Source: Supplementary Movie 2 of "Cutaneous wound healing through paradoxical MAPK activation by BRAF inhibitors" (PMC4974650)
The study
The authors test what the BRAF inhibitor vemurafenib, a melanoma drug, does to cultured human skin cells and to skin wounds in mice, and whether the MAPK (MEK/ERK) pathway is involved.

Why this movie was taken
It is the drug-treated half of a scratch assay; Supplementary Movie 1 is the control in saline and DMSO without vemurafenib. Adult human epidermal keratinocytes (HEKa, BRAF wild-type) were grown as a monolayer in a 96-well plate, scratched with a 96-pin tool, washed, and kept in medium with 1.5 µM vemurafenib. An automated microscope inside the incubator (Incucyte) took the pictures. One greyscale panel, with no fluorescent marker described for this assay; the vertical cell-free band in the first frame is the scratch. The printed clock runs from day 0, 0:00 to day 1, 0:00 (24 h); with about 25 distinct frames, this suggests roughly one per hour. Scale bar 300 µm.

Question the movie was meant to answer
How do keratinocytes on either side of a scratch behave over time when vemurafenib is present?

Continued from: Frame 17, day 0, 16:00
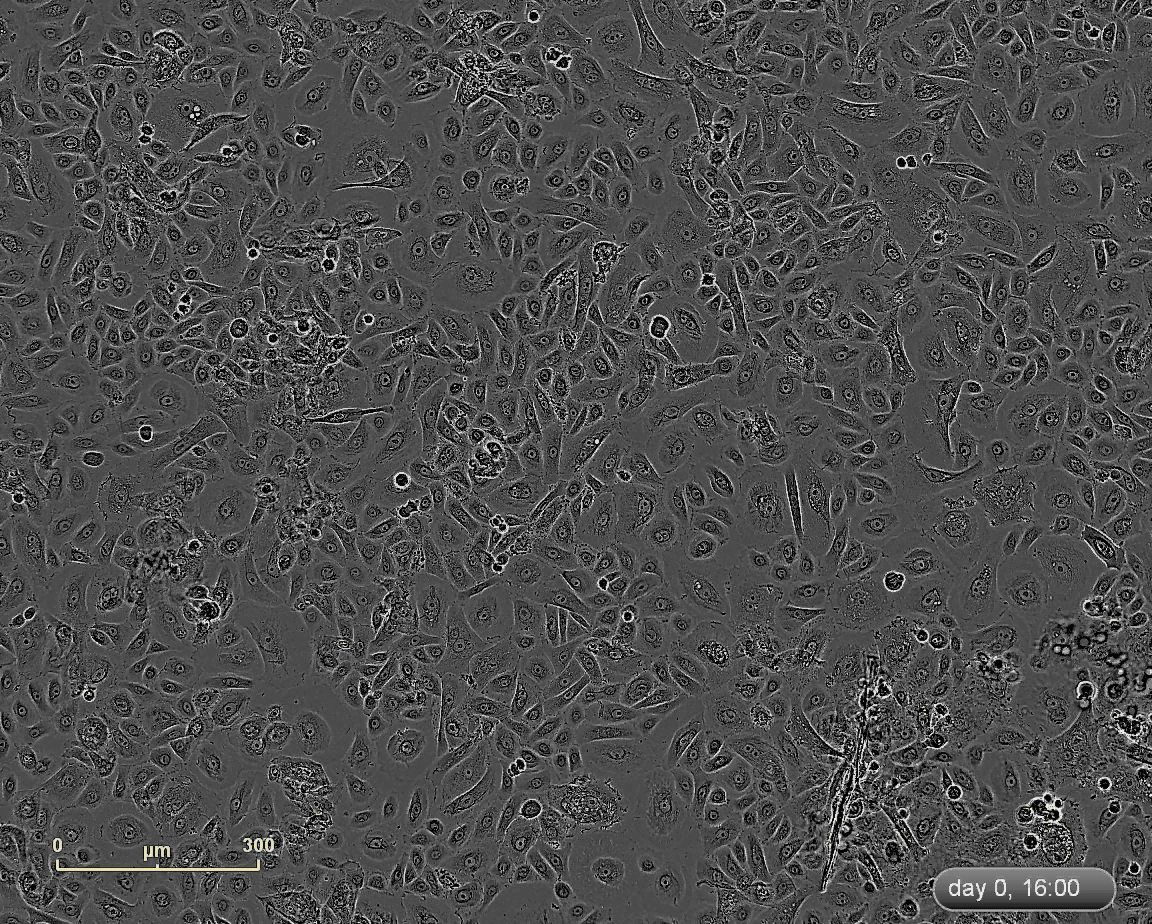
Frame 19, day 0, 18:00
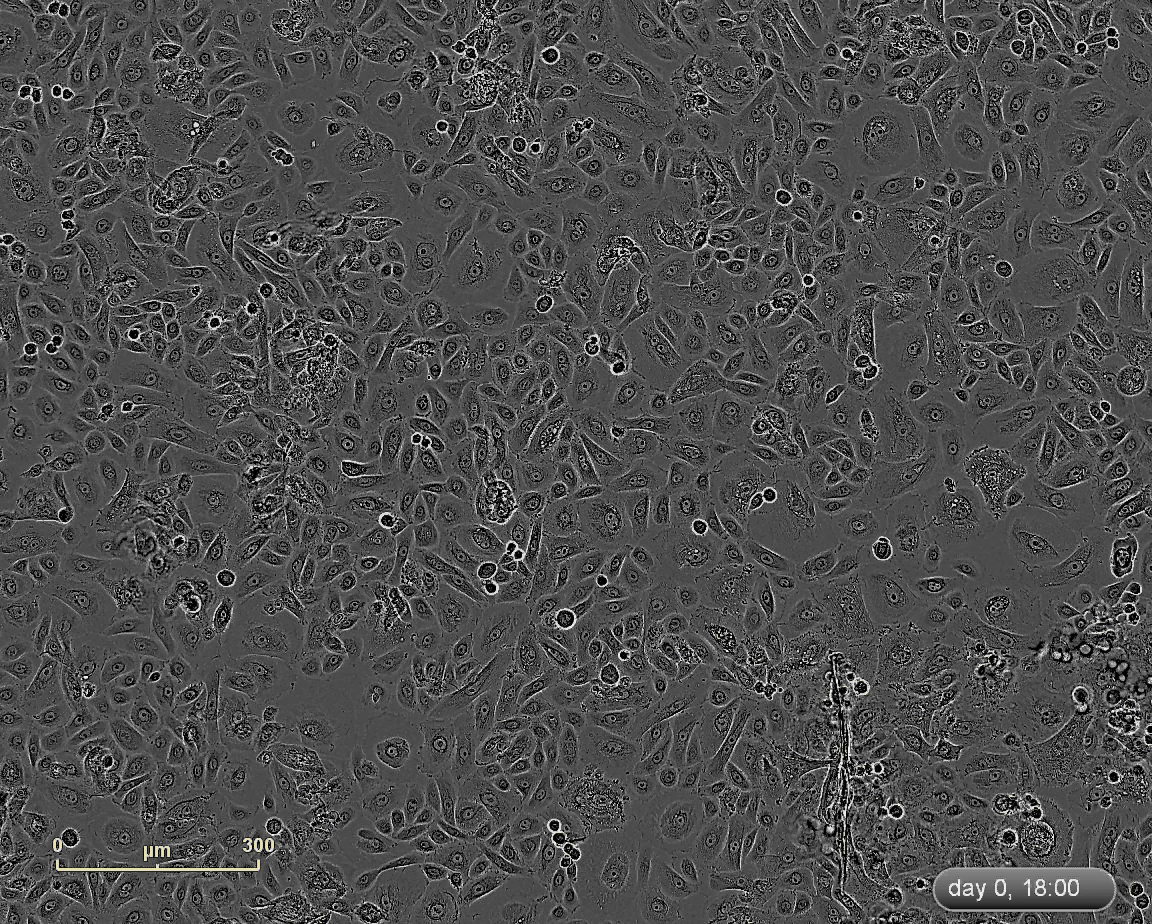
The keratinocytes are settling locally, and contact appears to slow at least one of them. The vacuolated cell with the broad lamella, crawling at about 35 µm/h before it met the spindle neighbour, moves only about 20 µm in the first hour and roughly 10 µm in the second. It now lies close to another large cell, so contact inhibition fits, though one cell proves little. The crescent-shaped cell, with more space ahead, covers roughly 55–60 µm toward the former wound and becomes elongated.

Rounded cells and doublets become more numerous across both former sheets and the refilled gap, rising by more than half in two hours, perhaps a wave of division after the wound relieved crowding. However, some rounding is not readily explained by normal mitosis: one refractile cell in the large clearing, already round at 15 h, is still round at 18 h and may be arrested, dying or weakly attached. The thin spindle disappears by 17 h as rounded cells appear beside it, but their lineage is uncertain. Clearings persist around large flat cells.

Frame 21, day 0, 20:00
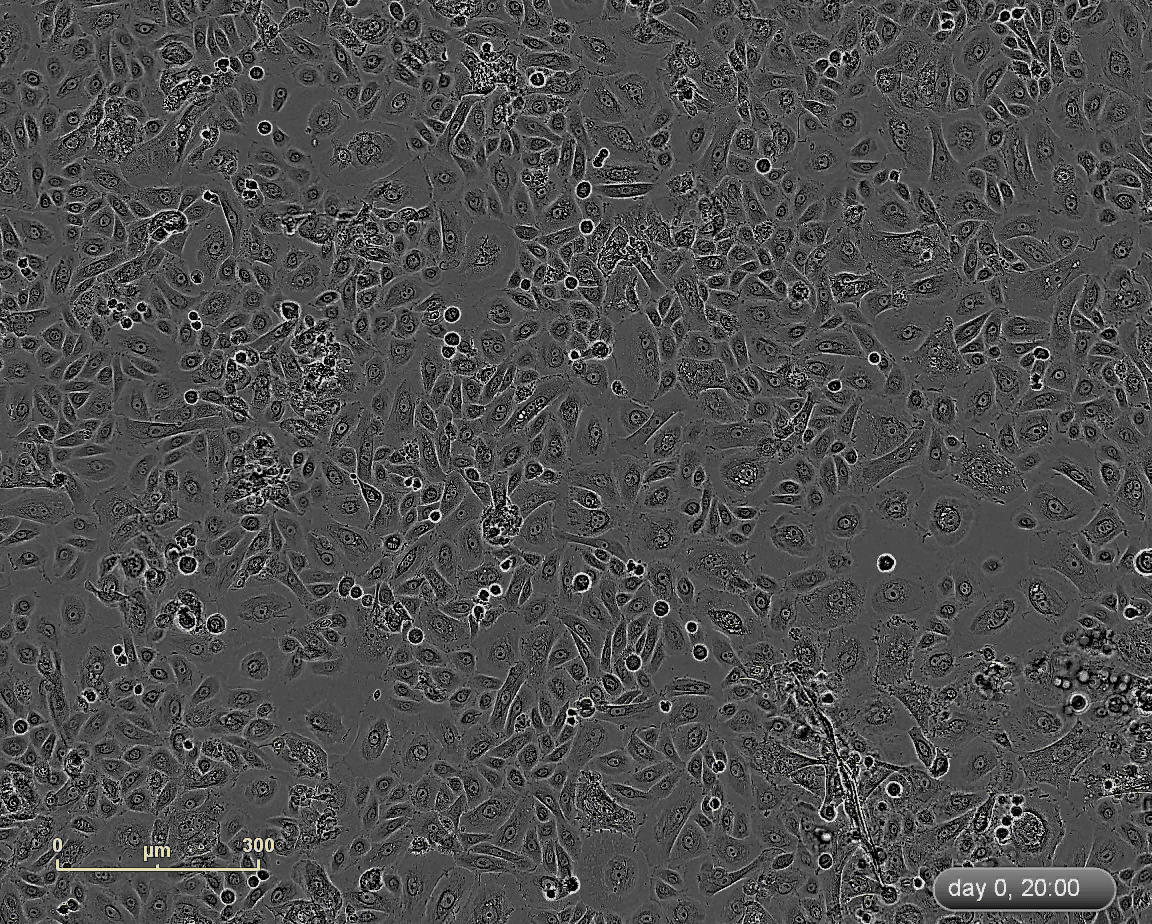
The keratinocytes are no longer advancing as two fronts; they wander locally while the sheet turns over. Two traceable vacuolated cells move about 30 and 40 µm in two hours, much of it along the former gap rather than across it, as expected once no free edge polarises them.

Rounding now appears to have at least two causes. One large rounded cell becomes a tight doublet within an hour and loses that form by 20 h, fitting mitosis, although crowding hides the daughters. Elsewhere, small refractile beads stay rounded throughout, rearranging in chains, and a rounded cell in the large clearing also fails to respread. These are more likely dying, arrested or weakly attached, so the rounded-cell count behind my suggested division wave probably overstates proliferation.

Clearings around the large flat cells still persist, perhaps because those cells migrate and divide little. Whether vemurafenib affects turnover needs the control.

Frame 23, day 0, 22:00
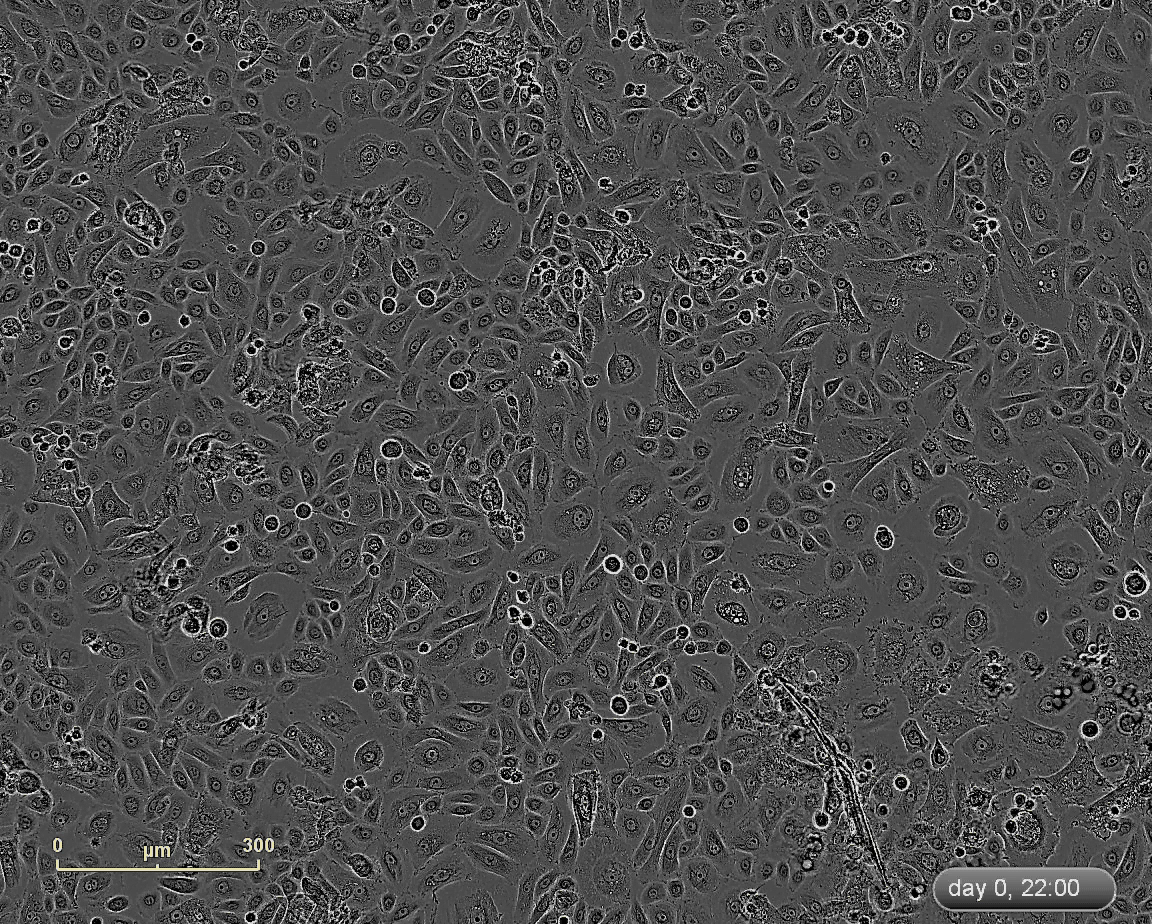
The keratinocytes remain in a state of turnover and local wandering, with the old wound no longer directing them. One vacuolated cell in the refilled area travels about 45 µm along the former gap in the first hour but only 15–20 µm in the second, ending oval among rounded neighbours. Two others there move little, though one elongates markedly, so they still remodel their cytoskeleton without net travel. In the looser originally faster sheet, a large vacuolated cell keeps about 30 µm/h, again linking motility to free space.

Persistent rounding gains support: one bright cell in the refilled area drifts with its neighbours yet stays round for two hours, and the rounded cell in the large clearing becomes irregular without respreading. Arrest, death or weak attachment fits these better than ordinary mitosis. A new cluster of rounded cells appears in a crowded region by 21 h and persists, perhaps mixing divisions with cells being shed by crowding. Clearings shrink or shift but have not disappeared.

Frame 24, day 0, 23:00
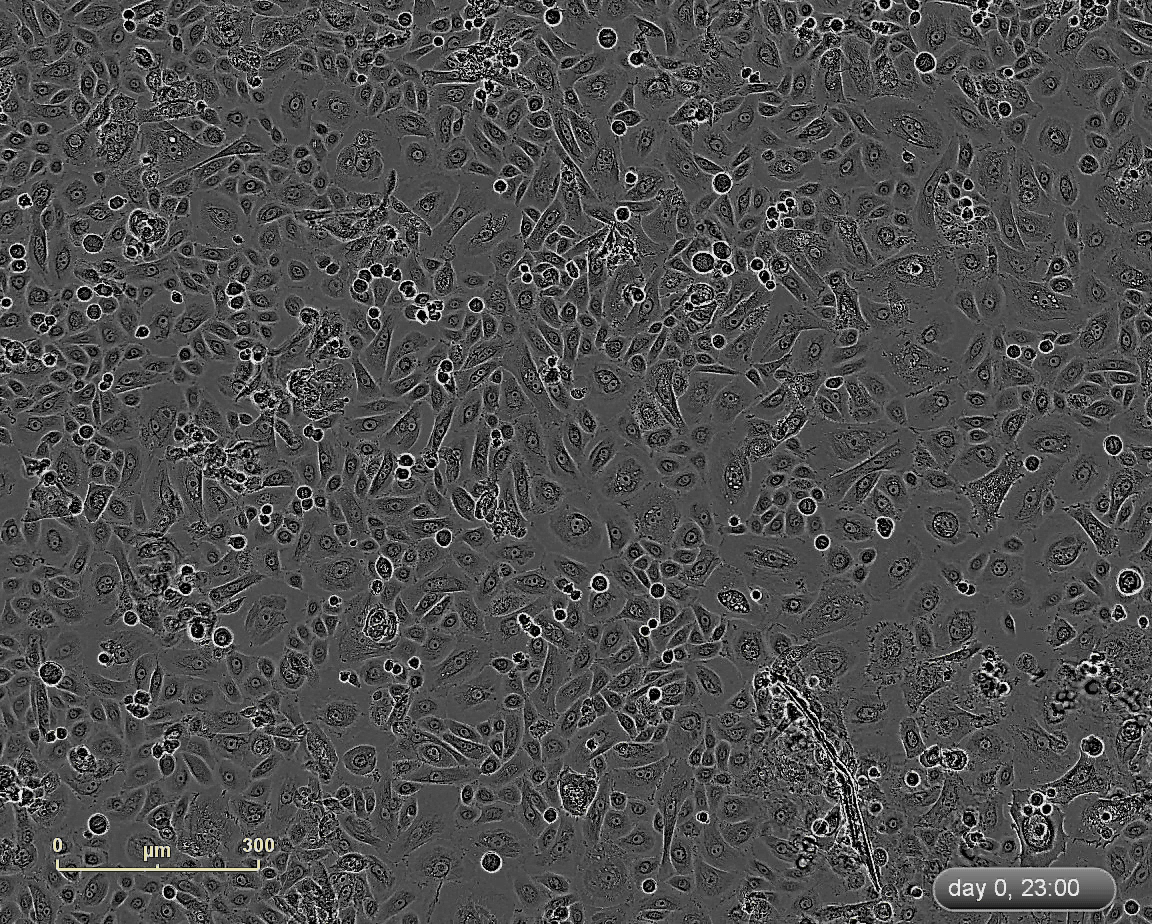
The keratinocytes undergo a sharp rise in rounding: rounded cells increase by roughly half across both former sheets and the refilled gap within this hour. At least two divisions contribute. In the refilled area, two large, single rounded cells at 22 h appear to be replaced by tight doublets one hour later, as expected when mitotic rounding proceeds to cytokinesis. Vemurafenib has therefore not abolished division. The vehicle control well shows only a handful of rounded cells at this time, but its cells also have far less free space, so drug and space cannot be separated as the cause.

Not all rounding fits that sequence. A bright cell nearby drifts about 30–35 µm yet stays round, the irregular one in the large clearing still has not respread, and small beads gather into a chain in a crowded region, perhaps including dying or shed cells. An elongated, granular cell also appears to contract into a compact mass, perhaps losing adhesion.

Three vacuolated cells move only about 10–30 µm, consistent with local wandering rather than renewed directed migration. Small cells pack tightly in patches beside flat ones, so confluence remains uneven.

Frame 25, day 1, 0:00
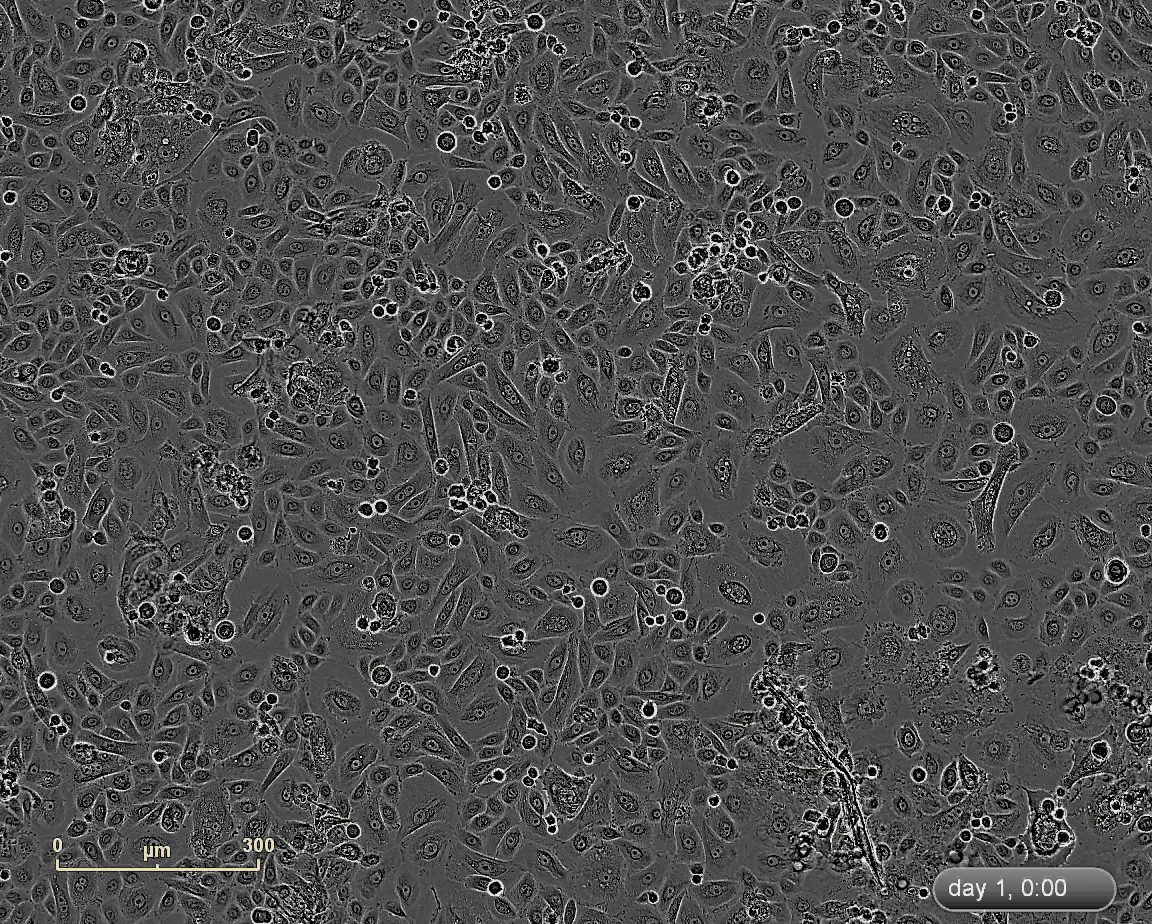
The keratinocytes end the 24 h still remodelling a sheet in which no wound edge remains. The bead chain in the crowded region has largely broken up within an hour, leaving a few rounded cells among small, flattened ones. Some beads may therefore have respread or been displaced rather than died. Rounded cells remain abundant across the field, though slightly fewer than at 23 h. Some have collected around two granular masses, perhaps weakly attached cells carried together by neighbours, though new mitotic rounding could contribute.

In the looser sheet, a broad, angular granular cell narrows into a spindle, showing that actomyosin-driven shape change probably continues without directed migration. Several vacuolated cells shift only about 15–25 µm.

Overall, under vemurafenib, scattered migration bridged most of the gap by 8–10 h; spreading, local wandering and some division then filled it unevenly. The vehicle control well, starting from a similar gap, is still open by about 500 µm at 24 h with its cells mostly in place, so closure was much faster in the treated well. Paradoxical ERK activation would fit, but one well of each cannot exclude well-to-well variation, and ERK is not reported here.

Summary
Keratinocytes repopulate a scratch chiefly by crawling. A free edge normally polarises them, Rac-driven lamellipodia pull them forward, and EGFR–ERK signalling supports the movement; none of these molecules is visible here. At 0 h two nearly confluent sheets faced a gap of about 700 µm. After little advance in the first hour, the gap narrowed to about 480 µm by 3 h and 200–260 µm by 6 h, with one sheet contributing more. Border cells increasingly left as separate spindles while cells behind them spread apart, so redistribution rather than division supplied most of the early advance. Scattered cells from both sides met around 8 h, bridged nearly the whole wound by 10 h and occupied its last large patch by 12 h. As they met, trackable cells slowed from about 35 to roughly 20 µm/h, then wandered and filled clearings. Rounded cells multiplied from about 17 h; some divided, others stayed round. At 24 h no wound edge remained, though packing was still uneven.

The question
With vemurafenib present, keratinocytes on both sides migrate into the scratch, mingle as loosely spaced cells and then even out their spacing: the 0 h frame shows the open wound, 8 h the meeting fronts, 14 h the repopulated gap, and 20–24 h continued remodelling. In Supplementary Movie 1, without the drug, a gap of about 690 µm is still about 590 µm at 12 h and 500 µm at 24 h, and trackable cells mostly move only 2–5 µm/h. The treated well therefore closed far faster, mainly by migration. This is one well of each, so replicates are needed. ERK is not reported here; vemurafenib does activate ERK in normal human keratinocytes, reversibly by MEK inhibition (PMC11601706), so a MEK inhibitor added to this assay would test the pathway.

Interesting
First, treated cells cross as individuals, while control cells stay mostly packed as polygons. In keratinocyte cultures elsewhere, vemurafenib mislocalises desmosomal proteins and weakens adhesion through MEK (PMC11601706), which could explain the scattering, but junctions are not seen here and separation may simply follow fast crawling. Stain desmoplakin and E-cadherin with drug, with and without a MEK inhibitor, at low and high calcium.

Second, rounded cells increase several-fold between 14 and 23 h under the drug, jumping by about half between 22 and 23 h, but stay few in the control. This could mean a division wave, mitotic delay, death or shedding. I am confident of the rise but not its meaning: some cells become doublets and respread, whereas one stays round from 15 to at least 22 h, far longer than normal mitosis. Track with H2B-GFP and a caspase-3/7 dye.

Third, clearings persist around large, flat cells while small cells pack tightly elsewhere. One very large flat cell shifted only about 20 µm from 8 to 16 h, yet a large vacuolated cell nearby crawled at about 35 µm/h until it met neighbours. Differentiated or senescent cells may contribute less to infilling, but confidence is low. Track cells, then stain them for involucrin, p16 and phospho-ERK.

